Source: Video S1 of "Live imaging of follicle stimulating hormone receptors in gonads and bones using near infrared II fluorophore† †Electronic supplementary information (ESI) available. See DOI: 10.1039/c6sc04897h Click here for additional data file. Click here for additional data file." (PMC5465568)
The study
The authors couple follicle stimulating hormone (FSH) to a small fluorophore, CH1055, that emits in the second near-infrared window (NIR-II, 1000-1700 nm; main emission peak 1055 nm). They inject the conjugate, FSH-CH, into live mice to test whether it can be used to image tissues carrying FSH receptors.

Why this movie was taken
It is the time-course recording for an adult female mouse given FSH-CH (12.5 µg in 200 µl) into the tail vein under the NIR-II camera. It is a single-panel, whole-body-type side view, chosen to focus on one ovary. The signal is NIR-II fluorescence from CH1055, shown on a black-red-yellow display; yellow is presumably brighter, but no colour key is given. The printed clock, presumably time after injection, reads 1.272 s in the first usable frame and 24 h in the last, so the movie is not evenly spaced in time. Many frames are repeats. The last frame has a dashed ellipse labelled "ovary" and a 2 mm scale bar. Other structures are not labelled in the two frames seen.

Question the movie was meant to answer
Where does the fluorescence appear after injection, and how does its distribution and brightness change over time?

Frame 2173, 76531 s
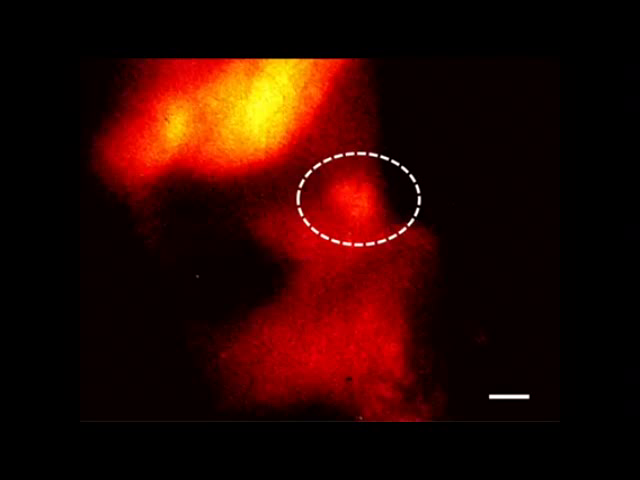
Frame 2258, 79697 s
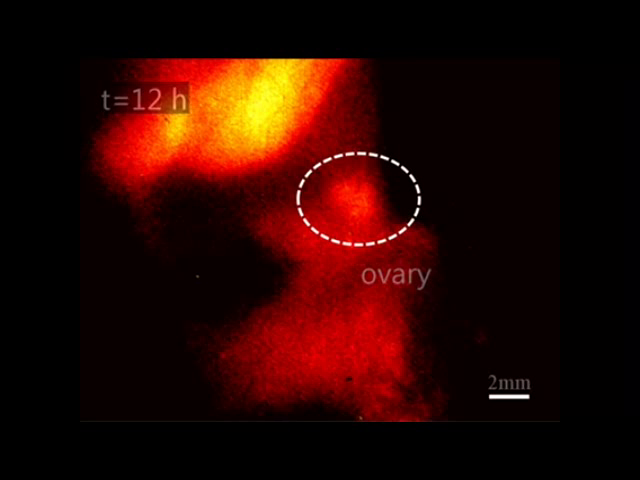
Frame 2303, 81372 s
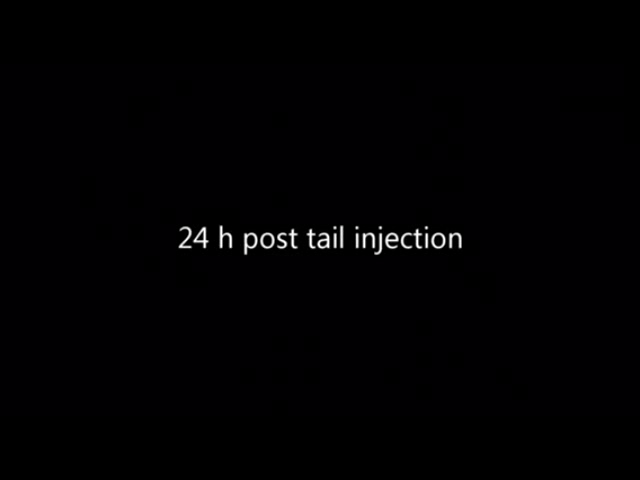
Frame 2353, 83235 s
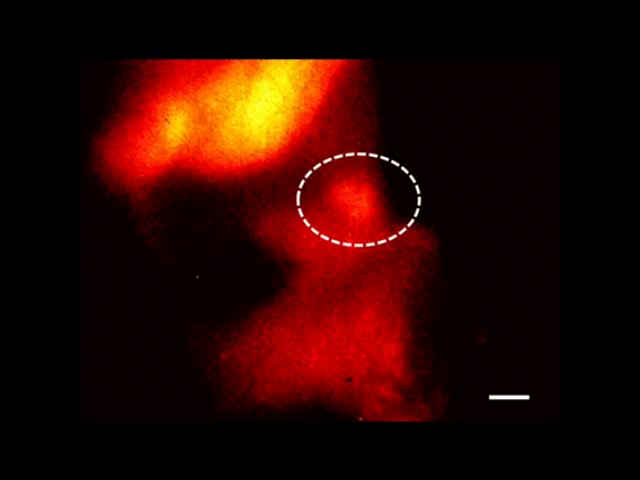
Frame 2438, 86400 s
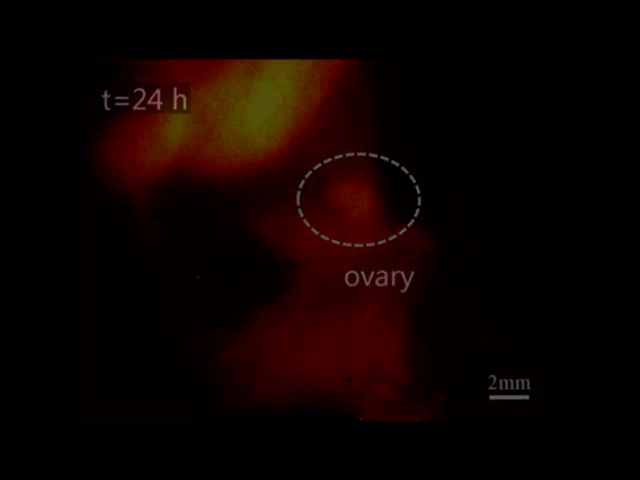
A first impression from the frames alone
The 12 h and 24 h time points appear to be the same picture. Seen: ovary, two-peaked kidney region, ragged tissue outline, brightness and fine grain all match between the two labels. Known: the mouse was repositioned between earlier late views, and independent exposures do not repeat random noise. Inference: one label carries the wrong image, so the movie cannot support persistence or clearance between 12 and 24 h, and the true time of the last ovarian signal is uncertain. This may be a movie-assembly error rather than an error in the underlying data.

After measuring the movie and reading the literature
Movie's 24-hour view reuses the 12-hour picture
In this movie of a glowing hormone reaching a mouse ovary, the view labelled 24 hours is the 12-hour picture shown again, whereas the paper's own figure prints a different, dimmer 24-hour picture.

The question was how long a fluorescent follicle stimulating hormone stays in the mouse ovary. The movie seems to answer that the ovary is as bright at 24 h as at 12 h. It cannot say this, because both labels carry one exposure. Two checks could not be run: raw camera files were unavailable, and the match to the printed figure is by eye.

What is seen. In all 84 of 84 overlay-free tiles, the fine grain of the '12 h' and '24 h' views correlates at 0.79 or more, and 81 tiles share one half-pixel displacement. Against the 6 h view, 0 of 42 tiles exceed 0.41, so camera pattern contributes little. Exposures of the live mouse seconds apart exceed 0.7 in 12 of 485 tiles, never across a whole view. Mean brightness of ovary, kidney and distal tissue agrees within 0.2%. A dark title card separates the clips and labels were redrawn, so the picture was placed twice and was not carried over by compression.

Which label is wrong. Fig. 2A answers what the movie cannot. Its 12 h panel is recognisably the repeated picture: two-lobed kidney, ragged flank, dark spot near the lower edge. Its 24 h panel is another picture, with a dim kidney, an isolated ovary and no visible flank. The 24 h clip is therefore the wrong one.

What it does to the biology. Fig. 2B, read by eye, has the ovary falling by roughly 30% between 12 and 24 h and neighbouring tissue by more than half. The movie hides both the loss and the improving contrast. Retention to 24 h does not rest on this clip, because a separate panel and a three-animal plot support it. The first reader was right about the duplication and the wrong label. The claim that the time of the last ovarian signal is uncertain holds for the movie alone, not for the paper.

What is untested. How it happened; an assembly slip is my inference, since the article prints the less flattering picture. Whether the printed 24 h panel is the same mouse is also unknown. The text and supplement do not mention the reuse, other opened figures show different experiments, and I found no correction in PubMed Central. Simple duplications of this kind are well described (PMC4941872).

A side check of 1 h against 2 h gave an intermediate 0.46, so I make no claim there.

Verdict: one duplicated time point in one movie, firmly confirmed, with no new biology. Anyone quantifying the movie should drop its 24 h clip and use Fig. 2A-B.

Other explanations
1. Two real exposures, mouse unmoved and signal stable for 12 h. Against: shared grain in 84 of 84 tiles, whereas live exposures seconds apart have median 0.29; equal brightness in three tissues; different printed 24 h panel. Under 1%.
2. Camera fixed-pattern noise. For: it does contribute a little, as 12 h v 6 h has median 0.168. Against: 0 of 42 tiles there exceed 0.41. Under 1%.
3. Video compression carrying the 12 h picture forward. Against: about 90 frames of dark title card between the clips, redrawn labels, half-pixel displacement. Under 1%.
4. The shared picture is really the 24 h one. Against: Fig. 2A labels it 12 h and prints another as 24 h. Would need swapped figure labels. About 2-3%.
5. The printed 24 h panel comes from another mouse, and this mouse was not imaged at 24 h. Not excluded by anything available; about 10-15%. It would not change the duplication.

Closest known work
PMC5465568 (source; opened): contains the panels that expose the mistake but does not state it.
PMC4941872 (Bik et al. 2016; opened in passages), nearest known: defines 'simple duplication', identical panels within one paper presented as different conditions, found in 230 of 782 problematic papers and judged most likely to be honest error. Same kind of event; here it is a supplementary movie time point. What is left as new is only this instance.
PMC4712933 (FSH-receptor peptide probe; opened in passages): target-to-reference uptake peaks 4-8 h after injection. Context only.
PMC11192963 (correction of incorrect images in a supplementary figure; listing only): analogous error, different paper.

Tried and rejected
Whole-mask correlations in a check (6 h v 12 h 0.86; live pairs 0.99) were driven by borders, labels and ellipses; replaced by clean patches and tiles. The ovary patch in a check was crossed by the ellipse and is discarded.
Two high live values in a check were also poor controls: the 0.988 patch is crossed by the kidney arrow, and the 0.80 patch (44 and 48 s, dye already present) is dim and contains a bright speck. The live control was rerun on tiles.
Are 1 h and 2 h also one exposure? They share geometry and dust at a scale of about 0.94 and grain correlates at 0.46. That is above the live median of 0.29 but below its 95th percentile of 0.57 and far below 0.89, while display scaling and saturation differ. Undecided; no claim.

